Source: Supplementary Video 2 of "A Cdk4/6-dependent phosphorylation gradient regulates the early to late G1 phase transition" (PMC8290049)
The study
The authors tag endogenous genes in hTERT-RPE1 cells (immortalised human retinal pigmented epithelial cells) to follow entry into the cell cycle in single living cells, and ask what cyclin-dependent kinases do during G1 phase.

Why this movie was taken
It is part of testing the reporter line. Cells were transfected with siRNA against the kinase Cdk2; companion movies show control siRNA and Rb siRNA. Red is p27-mCherry, the endogenous p27 protein, an inhibitor of cyclin A/E:Cdk2 whose level varies with the cell cycle. Green is H2B-eGFP, endogenous histone H2B, which marks nuclear chromatin; histone production is coupled to DNA replication. The two channels are overlaid in a single panel. According to the text, recording began about 36 h after transfection and lasted 48 h. There are 216 frames, some of them repeats; no clock or scale bar is printed, and the exact frame interval for this movie is not clear (the methods give 10 or 20 min).

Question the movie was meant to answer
How do p27 and H2B signals, and cell division, behave over time in single cells after Cdk2 siRNA?

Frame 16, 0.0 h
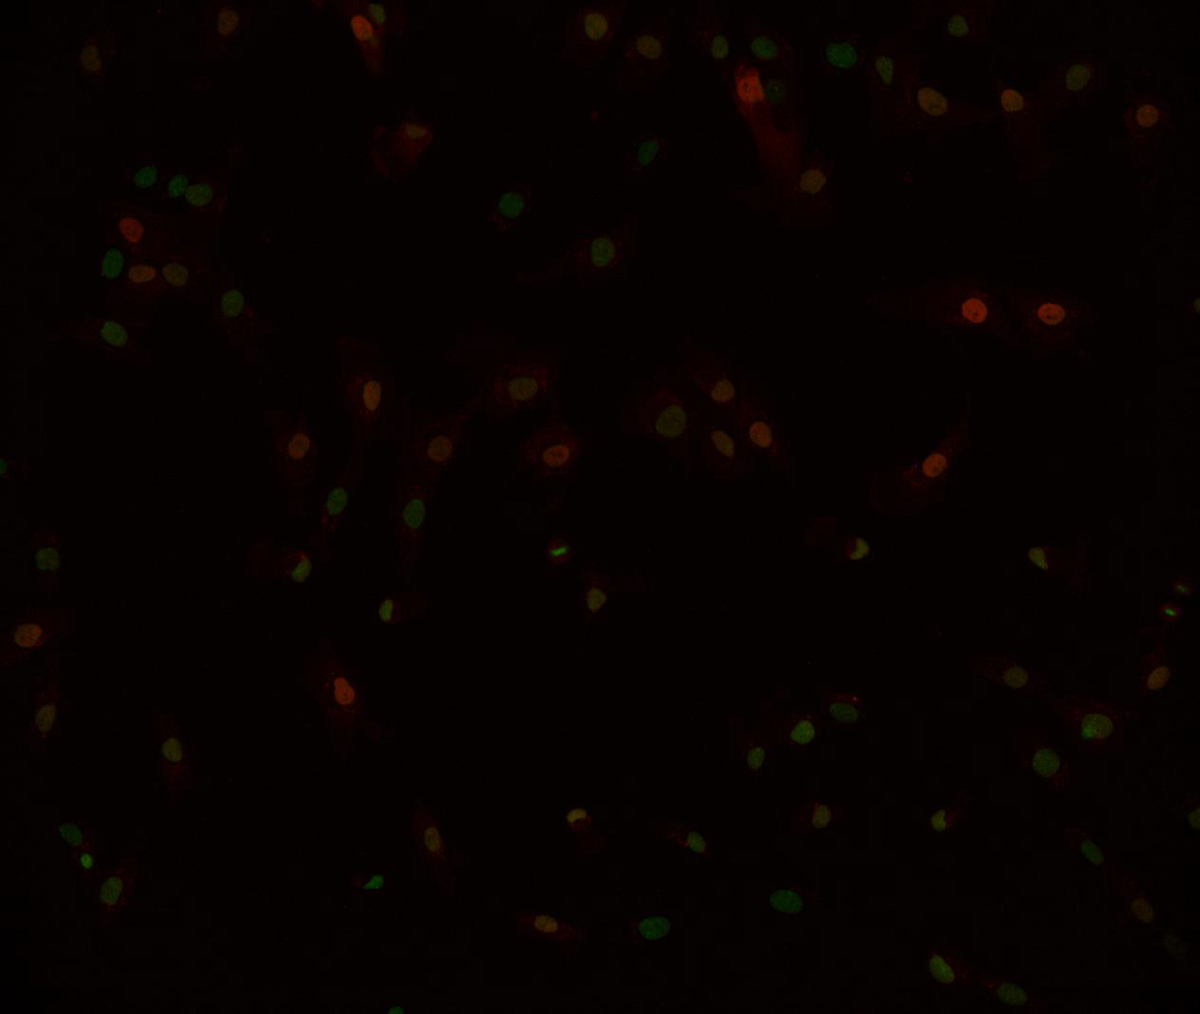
These RPE1 cells are cycling out of step, so one field samples many cell-cycle stages. From other work, p27 accumulates in quiescence and G1, where it binds and restrains cyclin E/A:Cdk2. As cells commit to S phase, Cdk activity phosphorylates p27, and the ubiquitin ligase SCF-Skp2 marks it for destruction. Histone H2B is made mainly during DNA replication, then packed into condensed chromosomes and shared between daughters at mitosis. A cycling cell should therefore lose p27, build up H2B and divide. Removing Cdk2 tests how much this sequence depends on it, since Cdk2 is both a target of p27 and one of the kinases that trigger its loss; Cdk1 or Cdk4/6 might compensate.

About 36 h after transfection, the population is sparse and mixed. Some nuclei are dominated by p27-mCherry, including the neighbouring pair right of centre, probably in G1 or quiescent. Others carry mostly H2B-eGFP, consistent with S or G2, and many show both. Division has not been abolished: a cell near the centre has aligned its chromatin into a compact metaphase plate, and another at the right margin also looks mitotic. Knockdown itself is not visible here, so these cells may retain some Cdk2.

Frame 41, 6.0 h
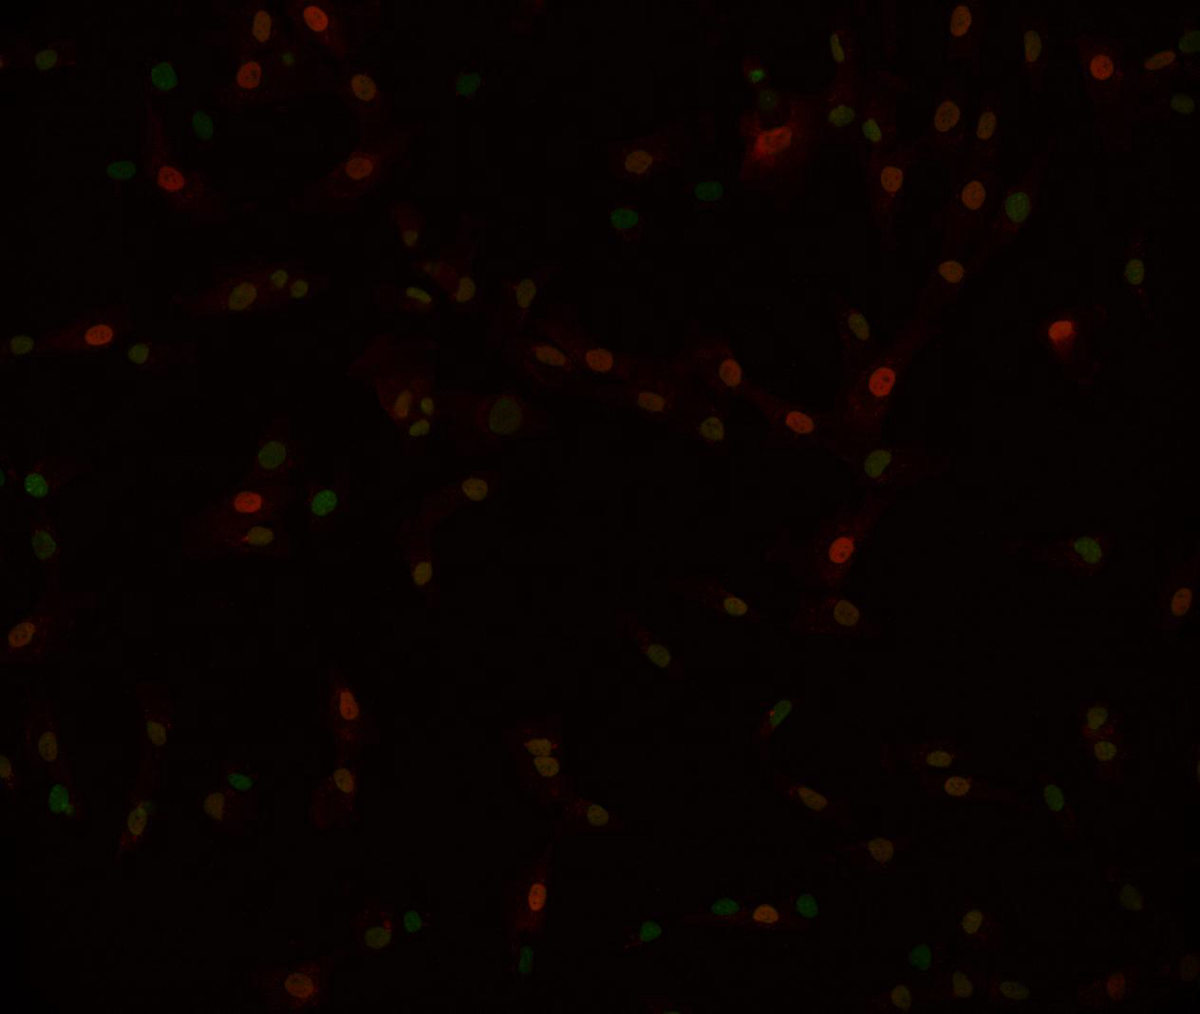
Mitosis is frequent, with at least eleven divisions in six hours, and low or moderate p27 does not prevent it, while strongly p27-rich cells hold their state. Near the lower margin a cell with visible nuclear p27 divides at about 1.7 h, and another beside the large p27-rich cell near the upper margin at about 5.3 h. Their p27 spreads through the cell as the chromatin condenses, as expected once the nuclear envelope opens, and both daughters show it again. By contrast, an H2B-only nucleus near the lower margin condenses and separates at about 4 h, and its probable daughters still show no p27 two hours later. The central metaphase plate has split into two daughter nuclei within one frame.

The p27-rich pair neither divides nor clears p27: the cells migrate apart with bright nuclei, and a third p27-rich cell below them behaves alike. Steady p27 probably means a G1 or quiescent hold in which production balances slow degradation. The dividing cells were probably past the start of DNA replication when recording began, so they say more about mitosis than about entry into S phase.

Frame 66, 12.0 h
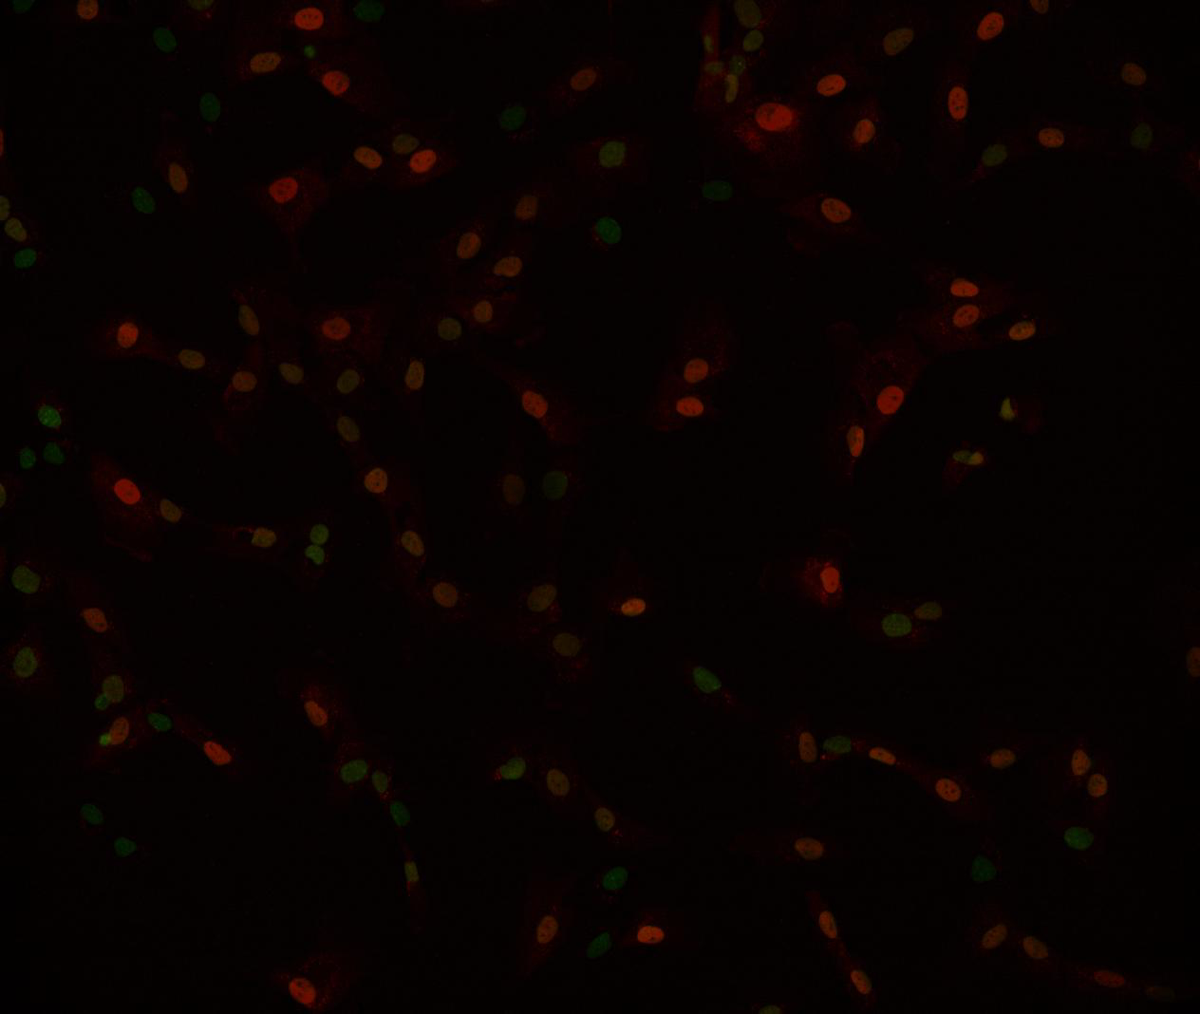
Two trajectories now separate: some cells run through mitosis, while many others pile up p27 without dividing. The H2B-rich cell between the two bright p27 cells, whose own p27 is low but visible, condenses its chromatin at about 10 h and has two daughter nuclei by 11 h, both carrying H2B and p27 by 12 h. Another cell to its right divides at about 7 h, and one in the lower left reaches anaphase at about 11 h; at least eight cells divide in these six hours. Division therefore continues after Cdk2 siRNA, perhaps through Cdk1 or residual Cdk2.

By contrast, a cell toward the right margin shifts from mostly H2B to clearly p27-rich, steadily and without dividing, and many neighbours brighten similarly, so the median nuclear p27 is about 60% higher than at 0 h. This gradual gain fits G1 cells whose p27 production outpaces its degradation. In the control siRNA movie nuclear p27 stays flat over the same span, so the rise belongs to the Cdk2 siRNA culture. The bright p27 pair still holds.

Some H2B-only nuclei gain no visible p27 and do not divide, so a low p27 signal alone is not proof of S or G2; a few cells may lack detectable reporter.

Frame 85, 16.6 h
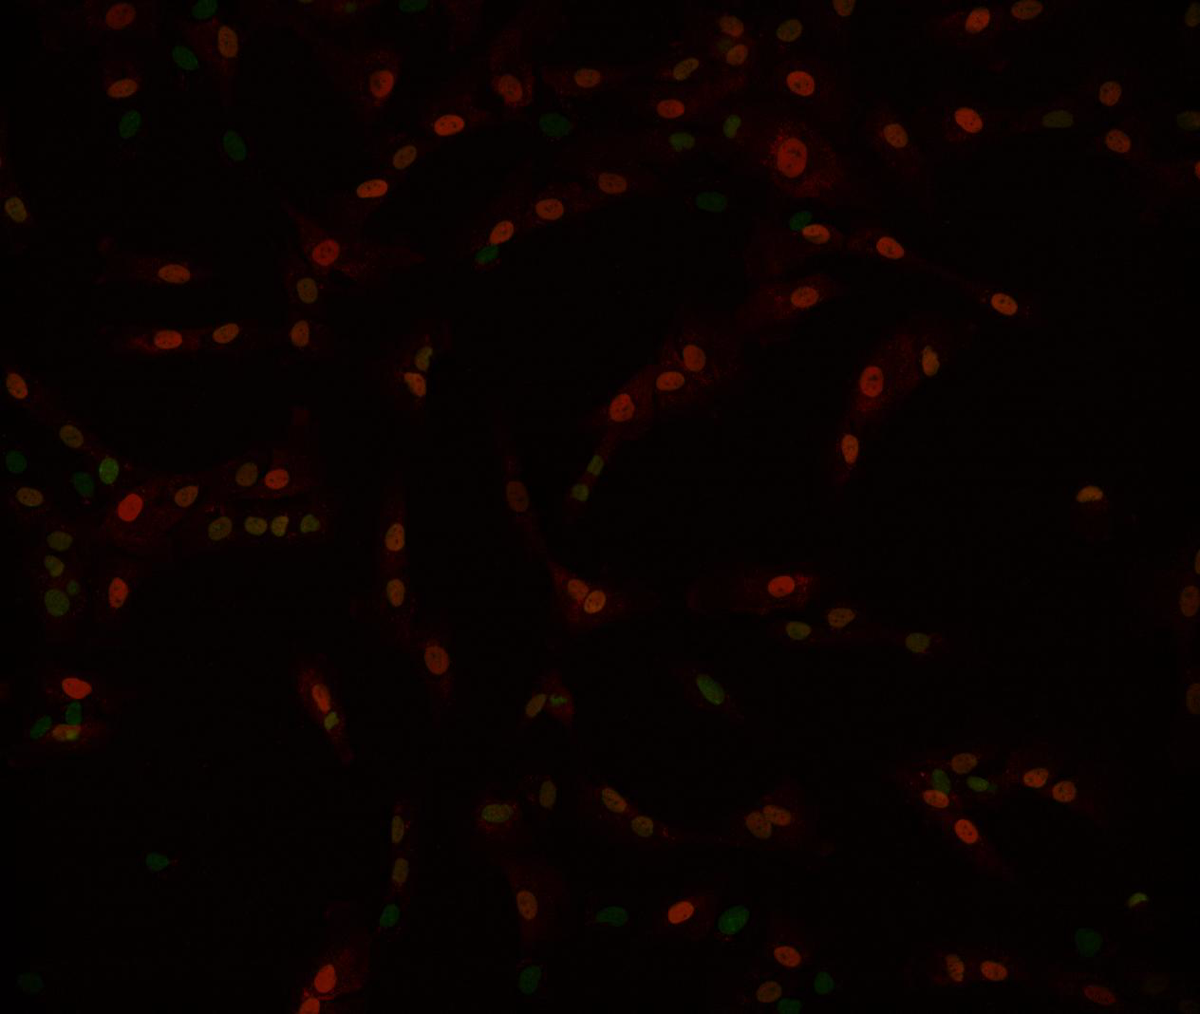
Cells still pass through mitosis into G1 after Cdk2 siRNA, but their p27 recovers slowly. An H2B-rich cell near the right-centre p27-bright cell, carrying low but visible p27, has a metaphase plate at 13.4 h and two nuclei a frame later. About three hours after that the daughter I can follow has p27 alongside H2B at little more than its mother's level, so p27 has been handed on and is only starting to climb. Another cell, beside the large p27-rich cell near the upper margin, reaches anaphase at 15.8 h; a third, near the centre, condenses at 16.1 h and has two small nuclei by 16.6 h.

One H2B-only cell in the upper centre condenses at 12.7 h and has two daughters by 13.4 h, yet both still lack visible p27 at 16.6 h. This strengthens the suspicion that some cells carry no detectable p27 reporter, although delayed accumulation remains possible.

The central p27-rich pair migrates without dividing or clearing p27, so continuing divisions coexist with a prolonged hold. Without visible p27 loss in a tracked cell, S-phase entry without Cdk2 remains untested.

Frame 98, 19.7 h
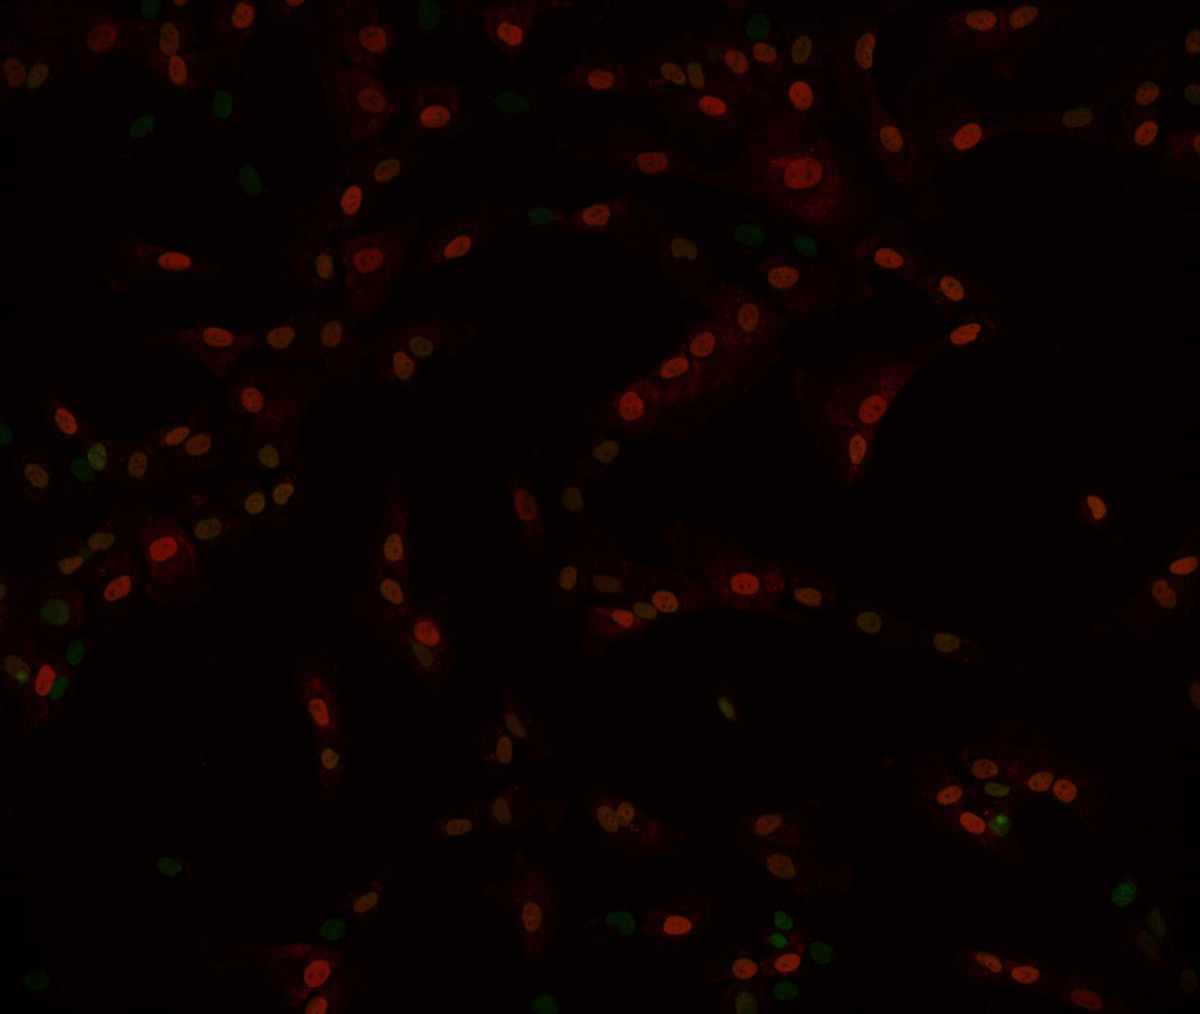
Daughter cells are rebuilding p27 within hours of division, so the return to a p27-holding G1 still operates after Cdk2 siRNA. The two small nuclei near the centre have moved apart and look clearly more p27-rich by 19.7 h; their nuclei have grown while keeping p27 concentration, so their total p27 has risen as H2B thinned out. A row of neighbouring nuclei on the left also shifts gradually toward p27, probably because production outpaces degradation in G1.

Mitosis continues as well. The isolated H2B-rich cell below the right-centre p27-bright cell reaches anaphase at about 17.0 h. Near the lower margin, an H2B-only cell condenses at about 19.2 h and has separated its chromatin by 19.4 h; its daughters still lack p27, but it is too soon to expect much.

In the lower-right cluster, a small sphere of condensed H2B appears by about 17.5 h and then lies against an intact H2B-rich nucleus. It is much smaller than a nucleus and forms no plate, so it is probably chromatin from a dead cell rather than a mitosis. The strongly p27-rich cells hold, and I cannot follow any cell clearing p27, so S-phase entry remains untested.

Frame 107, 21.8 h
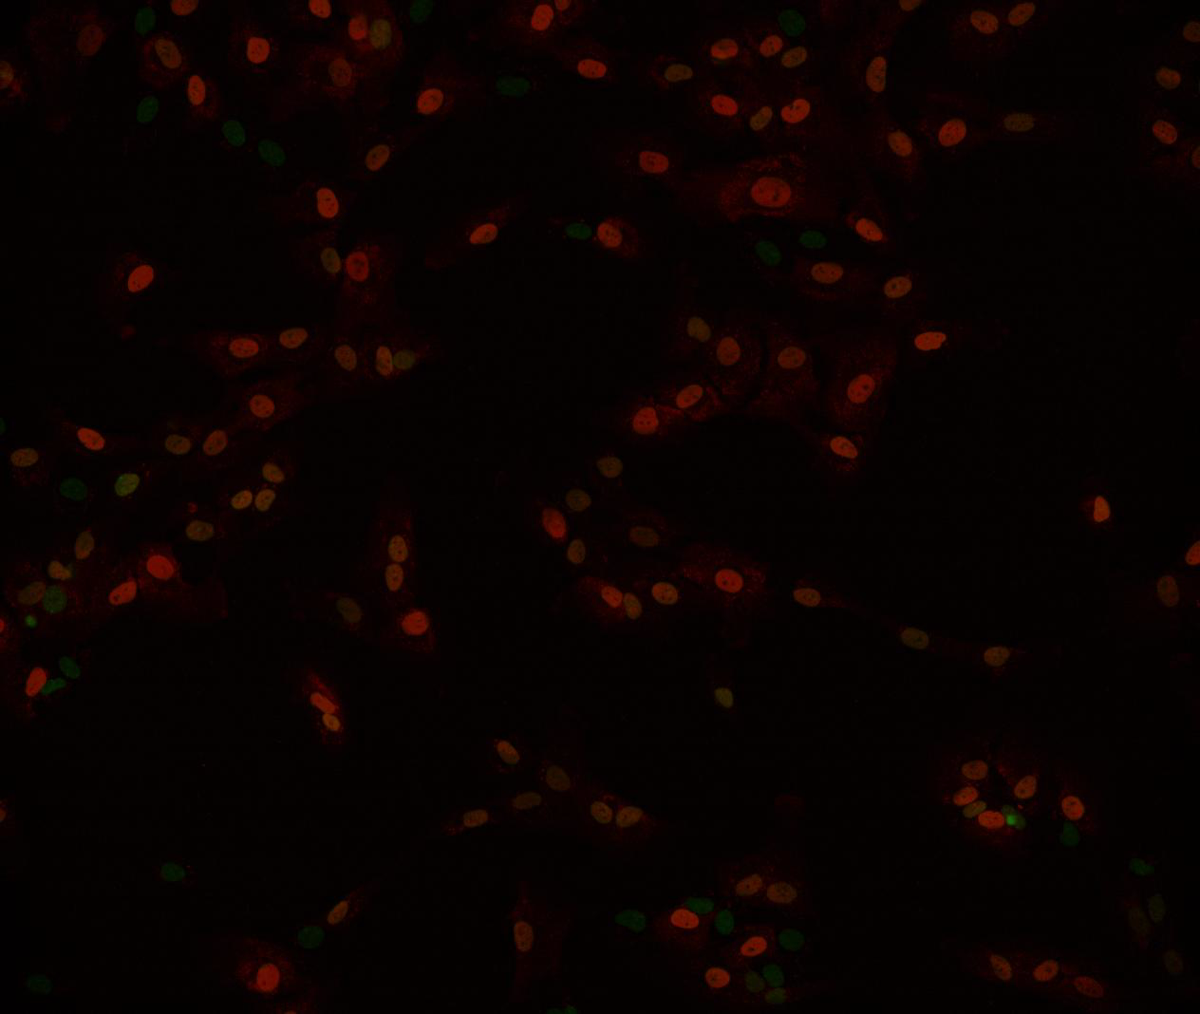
Cells that are H2B-rich with little or moderate p27 keep completing mitosis, while p27-high cells remain stalled and only migrate. In the lower-right corner, an H2B-only cell condenses its chromatin at 19.9 h, and by 20.9 h two nuclei are moving apart, neither with visible p27 by 21.8 h. At the lower margin, a cell showing both p27 and H2B forms a metaphase plate at 20.9 h, with p27 spread through its cytoplasm, reaches anaphase at 21.1 h and has two daughter nuclei by 21.8 h. Visible p27 is therefore compatible with finishing a division, as in the cells that divided in the first hours.

The condensed H2B sphere in the lower-right cluster stays against the same intact nucleus and has produced no daughters, which supports death over mitosis, although nothing links it specifically to Cdk2.

The chain of p27-rich cells at centre spreads apart with their nuclear p27 intact, consistent with a motile but non-proliferating G1-like state. I still see no convincing p27 clearance.

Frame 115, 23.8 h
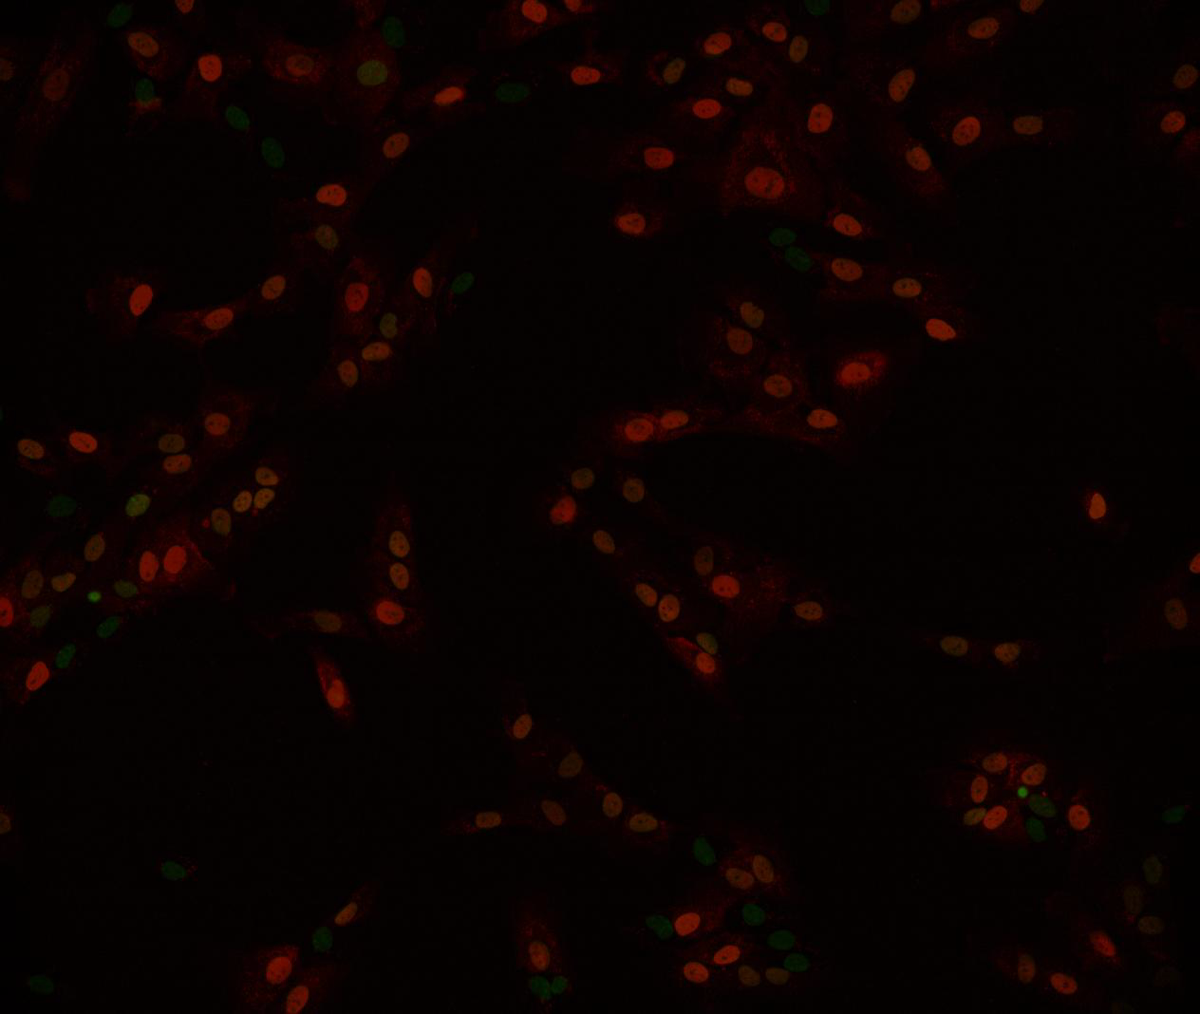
Recently divided cells are rebuilding p27, while p27-rich cells stay out of division. In the lower-margin cluster, the two daughters of the 21.1 h anaphase were mostly H2B at 21.8 h and now both show clear p27, a return to G1.

In the crowded cluster at the left margin, an H2B-rich cell with low p27 also divides: its chromatin condenses at 22.3 h, forms a plate at 22.6 h and separates at 22.8 h, leaving two adjacent nuclei by 23.0 h. A small condensed H2B body nearby persists throughout and is not one of the daughters.

The condensed H2B sphere in the lower-right cluster swings clear of its neighbouring nucleus at about 23.5 h, and that nucleus is intact, so the sphere is a separate dead remnant.

In the upper centre, a p27-rich cell and an H2B-only cell migrate together across open space, so motility does not track p27 level. The p27-rich cells along the central arc hold their signal, and still no tracked cell convincingly clears p27.

